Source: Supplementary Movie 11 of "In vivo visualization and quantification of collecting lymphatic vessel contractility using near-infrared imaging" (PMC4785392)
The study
The authors develop ways to film and measure the spontaneous pumping of collecting lymphatic vessels in living, anaesthetised mice, mostly with a near-infrared tracer infused into the vessel, and test how the vessels respond to applied drugs.

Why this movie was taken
It tests the drug on a vessel with no tracer infused. The flank skin of a Prox1-GFP mouse is opened surgically to expose the collecting lymphatic vessel. GFP (shown in grey) marks lymphatic endothelial cells, with strong signal in their nuclei; lymphatic valves are recognised by their brighter GFP. At 2 min on the printed clock, 40 µL of 60 µmol/L prostaglandin F2α is put onto the vessel; before that is baseline. The same vessel had earlier received vehicle (0.1% DMSO) in Supplementary Movie 10. Single panel, fluorescence stereomicroscope, 63× magnification, about 8 min, played at 30× normal speed; 8-min movies in the study were acquired at 2.5 frames/s. Scale bar 200 µm.

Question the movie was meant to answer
Does the vessel's diameter, contraction or valve movement differ before and after prostaglandin F2α, and if so how and when?

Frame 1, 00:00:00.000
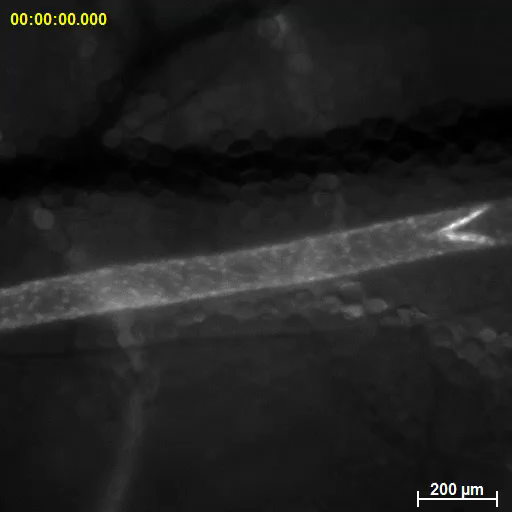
This is a collecting lymphatic, a self-pumping tube that moves lymph through flank skin. Prox1-GFP marks its inner endothelium, whose nuclei speckle the wall. The muscle that does the pumping is unlabelled, so its activity must be read from movement of the endothelial outline. In collecting lymphatics generally, pacemaker depolarisations open voltage-gated calcium channels in this muscle, and the resulting contractions squeeze each segment between valves (a lymphangion) while the valves prevent backflow.

The brightly GFP-positive V is one such valve. Its leaflets attach to the wall at the open end and converge on a point inside the lumen. Because leaflets point downstream, forward flow should run from the valve into the long segment in view. Rounded cells alongside are probably adipocytes, and the dark band running roughly parallel is probably a light-absorbing blood vessel.

At baseline, the segment is roughly 100 µm wide and fairly even in calibre, with no local constriction, so it appears relaxed and filled. The leaflets meet or nearly meet at their tips, but one frame cannot establish whether the valve is closed or whether the vessel is pumping.

Prostaglandin F2α, applied at 2 min, typically acts on Gq-coupled FP receptors to raise muscle calcium. It could therefore alter resting tone, contraction frequency or strength, and with them valve movement.

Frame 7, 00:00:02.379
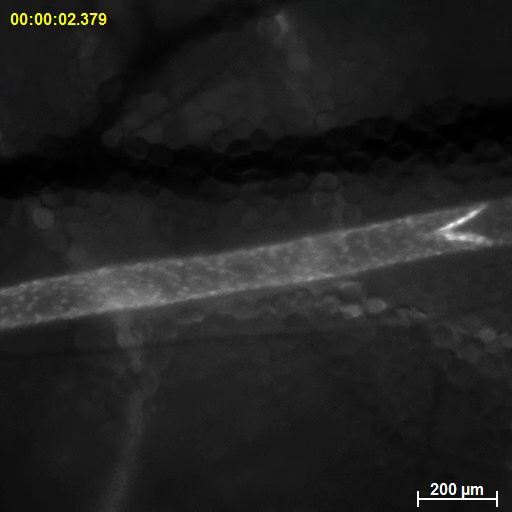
The lymphangion begins a shallow contraction. After a last slight filling at 0.8 s, both endothelial walls move inward, taking the middle of the segment from about 106 to 100 µm by 2.4 s, with a matching change at the far downstream end. The stretch next to the valve narrows only 2-3 µm. Circumferential shortening of the unlabelled muscle explains this best, because the adjacent fat cells move only 2-3 µm and the vessel stays in focus. At about 6%, the shortening is weak for a collecting lymphatic, so the stroke probably ejects little.

As the walls close, the valve slides roughly 5 µm along the vessel in its presumed downstream direction, about twice as far as the fat cells. That pattern fits a small lengthwise pull from the shortening segment, rather than bulk tissue drift alone. The leaflets keep converging at their tips and neither clearly part nor seal, so the slide does not establish flow or a valve cycle.

One narrowing this small cannot yet define a rhythm. In other mouse collecting lymphatics contractions recur spontaneously, so the test is whether the wall refills and shortens again.

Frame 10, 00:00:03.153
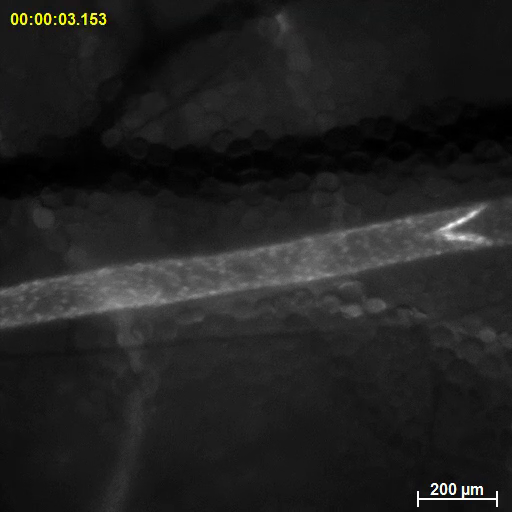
The lymphangion is nearing the end of its shallow stroke. The walls have drawn in a little further since 2.4 s, to about 99 µm in the middle and 102 µm at the far downstream end, some 7-8% below their width at 0.8 s. Inward movement has slowed, so the muscle is probably close to its peak force for this beat. The stretch beside the valve stays near 108 µm, so shortening is stronger farther downstream, perhaps because the valve's insertions stiffen the wall there.

The leaflets still converge without clearly parting or sealing, so such a weak stroke gives no sign of changing the pressure difference enough to move them. The valve has stopped sliding downstream.

The brighter Prox1-GFP patch where the side vessel meets the lymphatic persists. It probably reflects overlapping signal from a deeper, perhaps joining, lymphatic rather than a change in endothelial activity.

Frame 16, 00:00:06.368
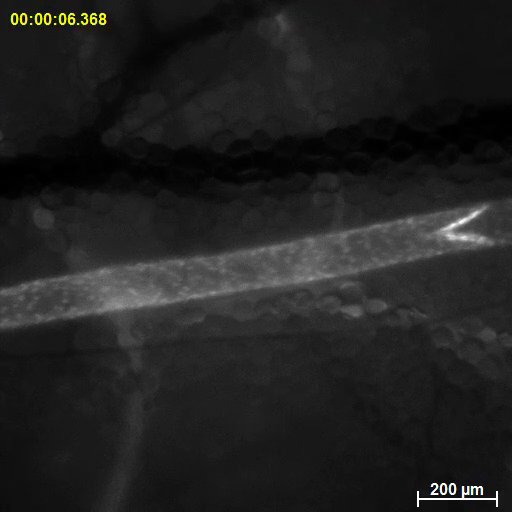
The lymphangion completes its first beat and starts to refill. Its walls are closest at about 4.0 s, with the middle near 98 µm and the downstream end near 101 µm, then move slowly apart to about 100 and 104 µm by 6.4 s. The narrowing at 3.2 s was therefore the bottom of a phasic contraction. The muscle takes about 3 s to shorten and relaxes more slowly, as expected if calcium is cleared gradually and lymph pressure reopens the wall against some remaining force.

As the walls part, the valve returns about 5 µm in the presumed upstream direction, undoing its slide during shortening, while the fat cells return about half as far. The reversal supports a pull by the contracting segment, although breathing or neighbouring segments could add to it.

The leaflets stay convergent throughout. A stroke of 7-8% evidently does not visibly shift them, so neither ejection nor inflow through this valve can be read from their shape.

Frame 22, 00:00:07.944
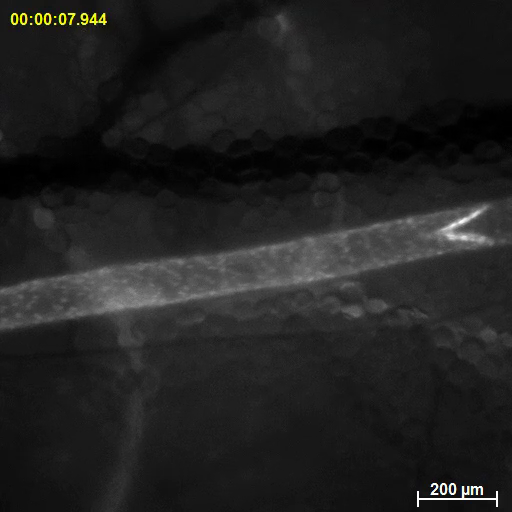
The lymphangion finishes refilling. Between 6.4 and 8.0 s its endothelial walls move apart from about 100 to 104 µm in the middle and from about 104 to 109 µm at the downstream end, bringing both close to their widths before the first stroke. The muscle is relaxing and lymph pressure is probably stretching the wall back, which completes one contraction cycle of about 7 s from one filled state to the next.

The stretch beside the valve changes by only about a micrometre, so the wall there takes little part in either shortening or refilling. The leaflets hold the same convergent shape and position, so nothing indicates that they open further to admit lymph. Lymphatic valves are generally biased toward the open position (PMC10044971), so a valve that hardly moves during weak beats need not be shut.

The vessel is therefore pumping weakly at baseline, and prostaglandin F2α will act on a muscle that already has a rhythm. One cycle cannot yet fix that rate.

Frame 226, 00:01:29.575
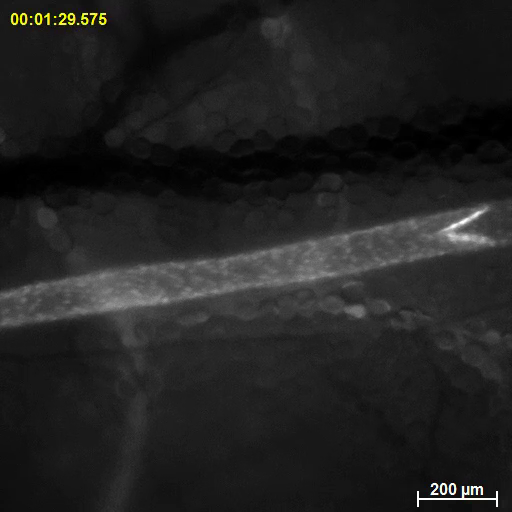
The lymphangion has been beating throughout this baseline stretch, and its strokes deepen before any drug. In the first minute it contracts roughly every 7 s, with the middle cycling between about 105 and 97 µm, apart from one deeper stroke near 0:17. By 1:20-1:30 the strokes are about 8 s apart and reach 88 µm, while the refilled width is still about 101 µm. The beat caught here draws the walls in from 1:27 to 1:30, and the previous one is narrowest at about 1:22. The middle and downstream end shorten together, with less change near the valve. The few-micrometre movement of neighbouring fat cells cannot account for this.

Because filled width falls only slightly while contracted width falls more, the muscle is probably developing stronger phasic force rather than a sustained rise in tone. Recovery from handling or changing filling pressure could do this; the movie does not say which.

The leaflets keep a convergent V through every beat, so ejection past this valve is not shown. Prostaglandin F2α must be judged against a baseline that is itself strengthening.

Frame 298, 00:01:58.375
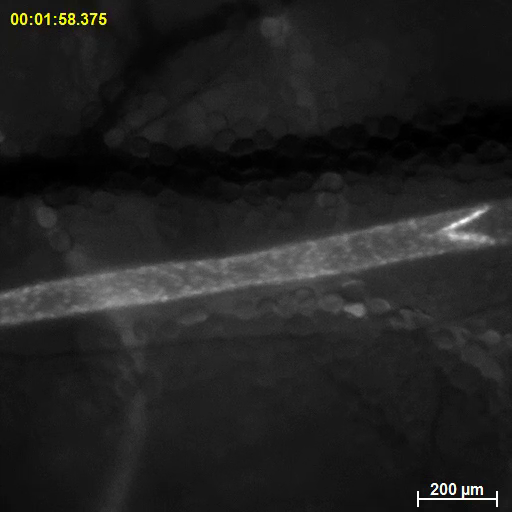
The lymphangion beats three more times before the drug, and its strokes are now clearly stronger. The middle is narrowest at about 1:40, 1:49.5 and 1:58, so beats are some 9-10 s apart. The 1:40 stroke is the deepest so far, shortening the vessel from about 100 to 78 µm, roughly a fifth. In the beat caught here the walls refill to about 99 µm by 1:55, then close to about 81 µm by 1:58, along the middle and downstream end together. Narrowing over such a length within 2-3 s fits a calcium action potential spreading between electrically coupled muscle cells, though no travelling front is resolved.

As the walls narrow, the valve slides perhaps 10-13 µm in the presumed downstream direction, about twice as far as the fat cells, probably pulled by the contracting segment. The leaflets keep the same V even at this depth. An inlet valve would be expected to shut if pressure beyond it rose enough, but neither closure nor ejection is visible.

Prostaglandin F2α will thus meet a vessel caught mid-beat and already contracting more strongly, so one narrow frame soon after 2 min would not by itself show constriction.

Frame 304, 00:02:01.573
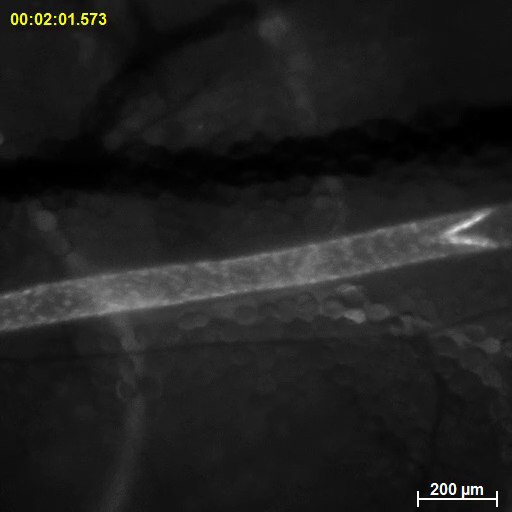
The drug drop has just reached the tissue, and the lymphangion shows no constriction in the first second or two. The vessel, fat cells and blood vessel all blur together at 1:59.97, then sharpen with the vessel and adjacent fat cells displaced together by roughly 10-15 µm. That fits liquid landing on the preparation, not muscle activity.

Once back in focus at 2:01.6, the downstream end is slightly wider than at 1:58.4, perhaps 85-90 µm against about 80 µm. This direction fits the muscle relaxing and the segment refilling after its baseline beat, although the altered focal plane could account for a few micrometres.

The leaflets still converge after refocusing, with no resolvable opening or closure. An immediate response is not necessarily expected: prostaglandin F2α probably still has to diffuse through the outer tissue to the muscle before FP receptors can raise calcium. Its effect therefore remains untested, and the fluid disturbance itself must be judged against the vehicle recording.

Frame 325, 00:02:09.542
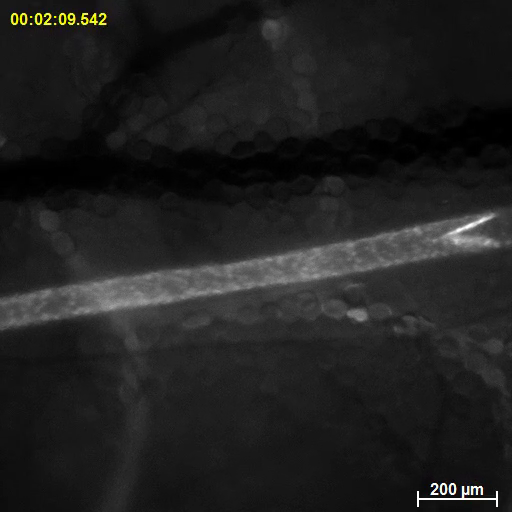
The lymphangion contracts along its whole visible length, its first clear stroke since prostaglandin F2α was applied and its deepest so far. The walls refill first, reaching about 98 µm in the middle and 105 µm downstream by 2:05, so the resting calibre is still that of baseline. They begin to close at about 2:06 and by 2:09 the middle is near 70 µm, a shortening of nearly 30%, against roughly a fifth in the strongest baseline beat. The stretch beside the valve, which usually shortened little before, narrows by about a fifth too. Fat cells shift far less, so muscle shortening explains this better than the remaining focus change. The Prox1-GFP endothelium also looks denser, as expected when the same cells line a smaller circumference.

FP-receptor signalling could be adding calcium to each transient within seconds of application. The same vessel's strokes did not deepen after a drop of vehicle, so the fluid alone is a less likely cause, but strokes were already growing before 2 min and one beat is not proof. Whether the wall now relaxes will separate a phasic stroke from sustained tone.

The leaflets still converge. One looks straighter and sharper from about 2:04, before the narrowing, so this probably reflects focus and does not establish closure.

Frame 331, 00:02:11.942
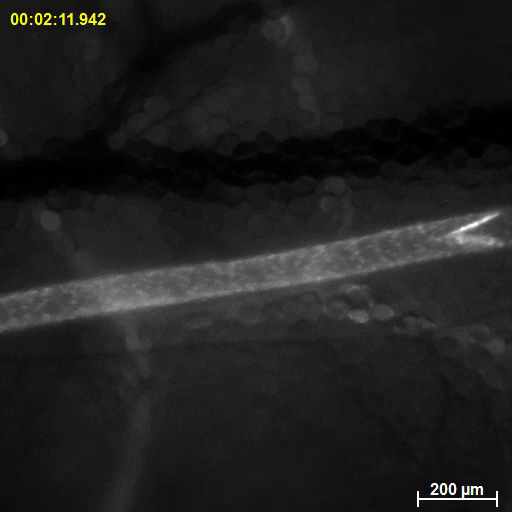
The lymphangion relaxes and begins to refill, so the contraction at 2:09.5 was a phasic stroke rather than the start of a held constriction. Its walls stay close together until about 2:10.4, then move apart by 2:11.2 and slightly more by 2:11.9, taking the middle from roughly 70 to about 80 µm and the downstream end to about 90 µm. The muscle is probably clearing calcium from its cytoplasm, letting elastic recoil and lymph pressure reopen the vessel.

As the walls part, the valve slides roughly 10-15 µm upstream while the fat cells beside it barely move. This reverses the downstream slide seen in the last baseline beat, supporting a pull by the contracting segment. Focus also changes around 2:11, so part of the widening may be optical.

The leaflets remain convergent, so refilling through this valve is not shown. If prostaglandin F2α has reached the muscle, it has not yet prevented relaxation; its effect on rate needs several more beats.

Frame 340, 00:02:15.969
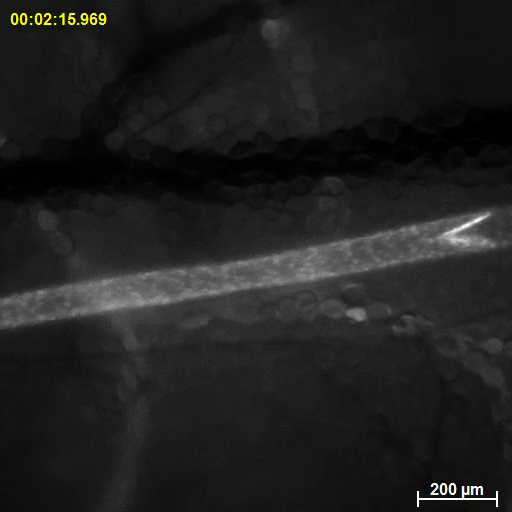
The lymphangion finishes refilling and starts another contraction, its second clear stroke since prostaglandin F2α was applied. Its walls reach about 90 µm in the middle by 2:13.5, then draw together from 2:14.4 to about 73 µm by 2:16.0. From narrowest point to narrowest point, this stroke follows the last by about 7 s, within the 7-10 s spacing at baseline. The muscle therefore still relaxes between beats with no clear change in rate, and probably keeps its own pacemaker rhythm. It refills less completely than the 98 µm reached before the previous stroke, which could mean some force is being kept between beats or simply that the next beat arrived early. Two strokes are too few to tell.

The valve again moves downstream as shortening begins, by about 15-20 µm while neighbouring fat cells move only around 5 µm, which strengthens the case for a pull by the contracting segment. The leaflets keep the same V. Their tips look crisper from 2:14.4, but the tissue's focus shifts at the same time, so closure is not shown.

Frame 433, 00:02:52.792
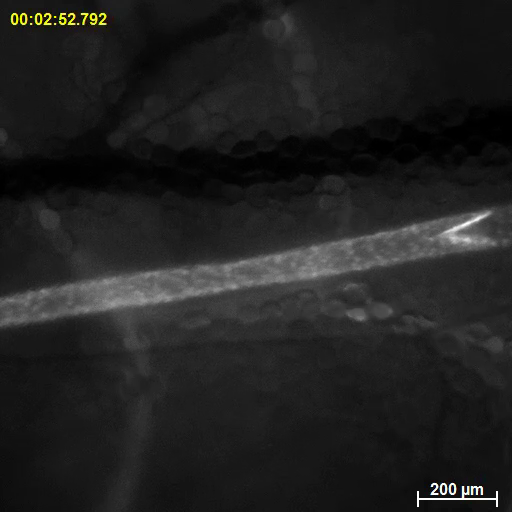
The lymphangion still beats nearly a minute after prostaglandin F2α, but its muscle now relaxes less completely, the first sign of rising tone. The middle refilled to about 98 µm just before the first post-drug stroke, then to about 92, 84, 80 and 86 µm in turn, while contracted width falls from about 70 to 61 µm at 2:43. Fat cells stay roughly in place, so FP-receptor signalling probably keeps some calcium or myosin activity on between beats, although reduced inflow could contribute. The same vessel held its width at this stage after vehicle.

Beats become less regular, 8-12 s apart, and after some strokes the walls linger half-closed before refilling. In the cycle caught here they are close together at 2:44.8, separate to about 86 µm by 2:48.6, then close again by 2:51-2:52.8. Prolonged narrow phases fit slower calcium clearance.

The valve slides upstream during filling and downstream during shortening, strengthening the case for traction. Its leaflets keep the V with no resolved opening or closure.

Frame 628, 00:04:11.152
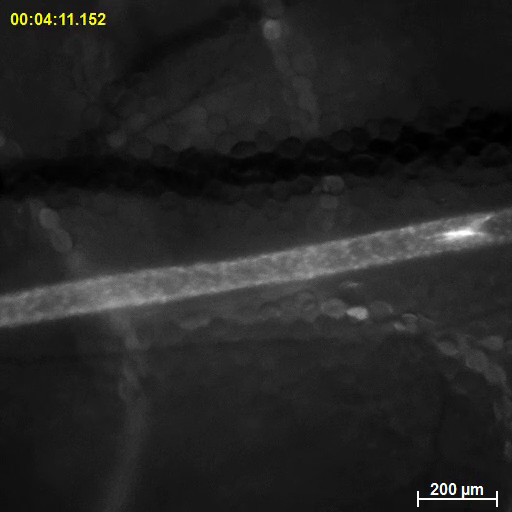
The lymphangion's tone keeps rising and its valve abruptly starts to work. At about 3:02, at the bottom of the deepest stroke yet (middle near 51 µm), the leaflets leave the V they had held from the start and collapse into a bright central streak. They stay there until about 3:28 while the wall beats on, then alternate between V and streak, a new V forming every 10-14 s. The streak looks like leaflets pressed together along their length, as bileaflet lymphatic valves do under adverse pressure (PMC10915029), so it is probably the shut state and the V the open or resting one; without visible flow this remains a guess. Lymphatic valves need much less adverse pressure to close when the vessel is narrow (PMC12658363), so constriction plus stronger strokes could explain the switch.

Refilled width falls from about 89 µm after that stroke to 71-80 µm by 3:35-4:12, and each stroke still closes to 50-60 µm. The beats are 8-10 s apart, so at most slightly slower than late baseline.

In the last cycle the leaflets form a V while the wall is narrow and return to the streak as it widens, but other cycles here reverse that order. The valve is therefore not simply following the beat of this segment.

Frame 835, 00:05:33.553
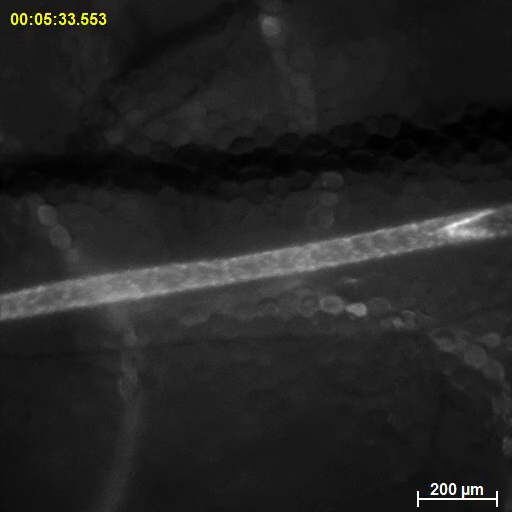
The lymphangion holds a raised tone, with its pacemaker beating on top of it. Through this stretch the middle refills to about 72-77 µm and shortens to 50-56 µm, roughly 30% per stroke, with beats about 9 s apart. Sustained muscle activation is more likely than drift, since fat cells stay in place. FP-receptor signalling probably keeps myosin partly active between beats. Strokes shorten the vessel by a larger fraction than most baseline beats, but from a smaller filled lumen.

The latest stroke is the deepest yet: the walls close between about 5:26 and 5:28, stay near 46 µm until 5:30-5:31, then separate, still filling through about 64 µm at 5:33.6. The scalloped endothelial outline probably reflects wrinkling inside shortened muscle, although sharper focus may help reveal it.

The leaflets switch between V and streak about every 12-13 s, more slowly than the wall beats, so the V falls at any phase: here it persists while the vessel is filled, gives way to a brief streak at contraction and returns. The short stretch of vessel visible upstream of the valve swells and narrows at about the valve's rhythm. The upstream segment is probably pumping at its own rate, and the valve answers the pressure difference between the two.

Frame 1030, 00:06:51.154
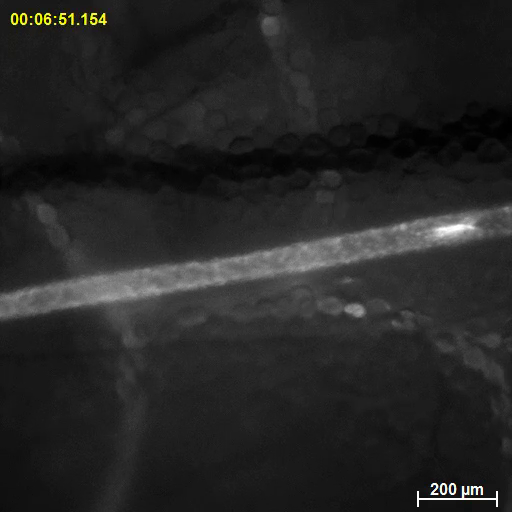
The lymphangion keeps pumping under sustained tone nearly five minutes after prostaglandin F2α, and its strokes become uneven. It refills to about 82 µm at 5:36 and 84 µm at 5:55, with only 68 µm between and after, and the stroke between them closes the middle to about 42 µm at 5:49, its narrowest yet. The alternation then fades to refills of 69-78 µm and contractions to 51-56 µm by 6:51. The muscle can therefore still relax well when a beat is delayed or inflow is good, yet never reaches its baseline calibre, so part of its force probably persists between calcium transients. Beats remain about 8-9 s apart, so tone and stroke depth have changed far more than pacemaker rate.

The valve cycles clearly: its leaflets form a central streak at 6:43, spread into a V by 6:45-6:46 as the vessel narrows, and return to the streak by 6:49.6 as it widens. The shape does not follow the fat cells' focus changes, so the leaflets do move. Over this stretch, however, V phases come at irregular intervals of about 12-22 s and at different points of the wall's beat. The order seen here cannot by itself say which shape is shut. Independent pressure changes upstream, where the vessel also widens around the time of the V, probably decide when the valve switches.

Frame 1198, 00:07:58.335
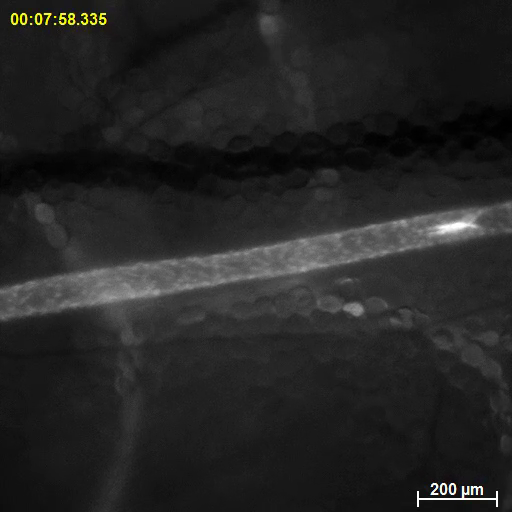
The lymphangion is still under raised tone almost six minutes after prostaglandin F2α, with no clear recovery. The middle has refilled to about 66-74 µm in the beats since 6:51 and reaches about 76 µm in the last one, against about 100 µm just before the drug. One fuller refill lies within the beat-to-beat spread, so it does not show that the drug effect is wearing off. Most strokes close the middle to about 50 µm and the latest to about 46 µm. FP receptors may still be driving the muscle, and the deep strokes show that its phasic machinery remains strong.

The walls close by 7:52, stay drawn in to about 7:54, then separate to full width by 7:58. Beats have been about 8 s apart since 6:51, so pacemaker rate is again little different from baseline.

The leaflets form a V at 7:48-7:52, as the vessel completes filling and then narrows, and fold to the streak by about 7:53, near the bottom of the stroke and before the walls widen. If the streak is the shut state, the valve closes late in this contraction and stays shut while the segment refills, so that lymph would have to enter by a branch or from downstream. Other beats switch at other phases, so this order is not a rule.

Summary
A collecting lymphatic pumps because its muscle contracts rhythmically between one-way valves; here Prox1-GFP endothelium reveals the wall and valve. The vessel beats from the first seconds, roughly every 7 s, cycling between about 105 and 97 µm. In the second minute strokes deepen, reaching 78-88 µm, and are 8-10 s apart, while the valve keeps a fixed V. Prostaglandin F2α lands at 2:00 with a fluid disturbance. The first full stroke after it, at 2:09, is deeper than any before (98 to 70 µm). Refilling then falls step by step, to about 75 µm by 2:58. At 3:02, at the bottom of a stroke to about 51 µm, the valve collapses into a central streak, stays there until 3:28, then alternates between V and streak. From about 3:40 the middle mostly refills to 66-78 µm and contracts to 50-56 µm, with a narrowest point of about 42 µm at 5:49 and two fuller refills to 82-84 µm near it. There is no clear recovery by 7:58.

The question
Largely answered. After prostaglandin F2α the filled diameter falls by about 30% and the contracted diameter by about 40-50%, building over roughly 90 s and then holding. Strokes shorten the vessel by about 30%, against 6-14% in most baseline beats and about a fifth in the strongest. Rate changes little: about 7 s between beats in the first minute, 8-10 s late in baseline, 8-9 s afterwards. The valve goes from a held V to repeated shape changes after 3:02. The same vessel under vehicle (Supplementary Movie 10) kept filled and contracted widths of about 112 and 98 µm, beats 8-10 s apart and a V throughout, so fluid application alone does not explain the change. Two limits remain: strokes were already deepening before 2:00, and this is one vessel. Lymph flow is not visible.

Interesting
The valve switches abruptly a minute after the drop, at the bottom of the deepest stroke to that point. The streak looks like leaflets pressed together, as in bileaflet valves shut by adverse pressure (PMC10915029), and lymphatic valves close at much lower pressure differences when the vessel is narrow (PMC12658363). Constriction may have brought a valve biased open (PMC10044971) within reach of closure. I am confident that the shape changes, moderately confident that the streak is shut. One puzzle is that the segment refills while the streak is held, so lymph might enter by a branch or from downstream. Film tracer flow with the leaflets, and measure pressure on both sides.

The valve does not follow the beat of the segment in view. After 3:28 it switches most often every 12 s or so, while the wall beats about every 9 s and the V falls at all phases of that beat. The short stretch upstream of the valve moves at about 12 s too. The two segments may be pumping at separate rates, with the valve reading the pressure difference between them. Confidence is moderate, because little of the upstream segment is in view. Film both segments together.

The valve slides downstream during shortening and upstream during filling, by about 5 µm in baseline beats and 15-20 µm after the drug, two or more times as far as nearby fat. Contracting segments may pull lengthwise on valve attachments, perhaps coupling neighbours mechanically. I am moderately sure. Track endothelial nuclei for lengthwise strain, then repeat with a calcium-channel blocker.

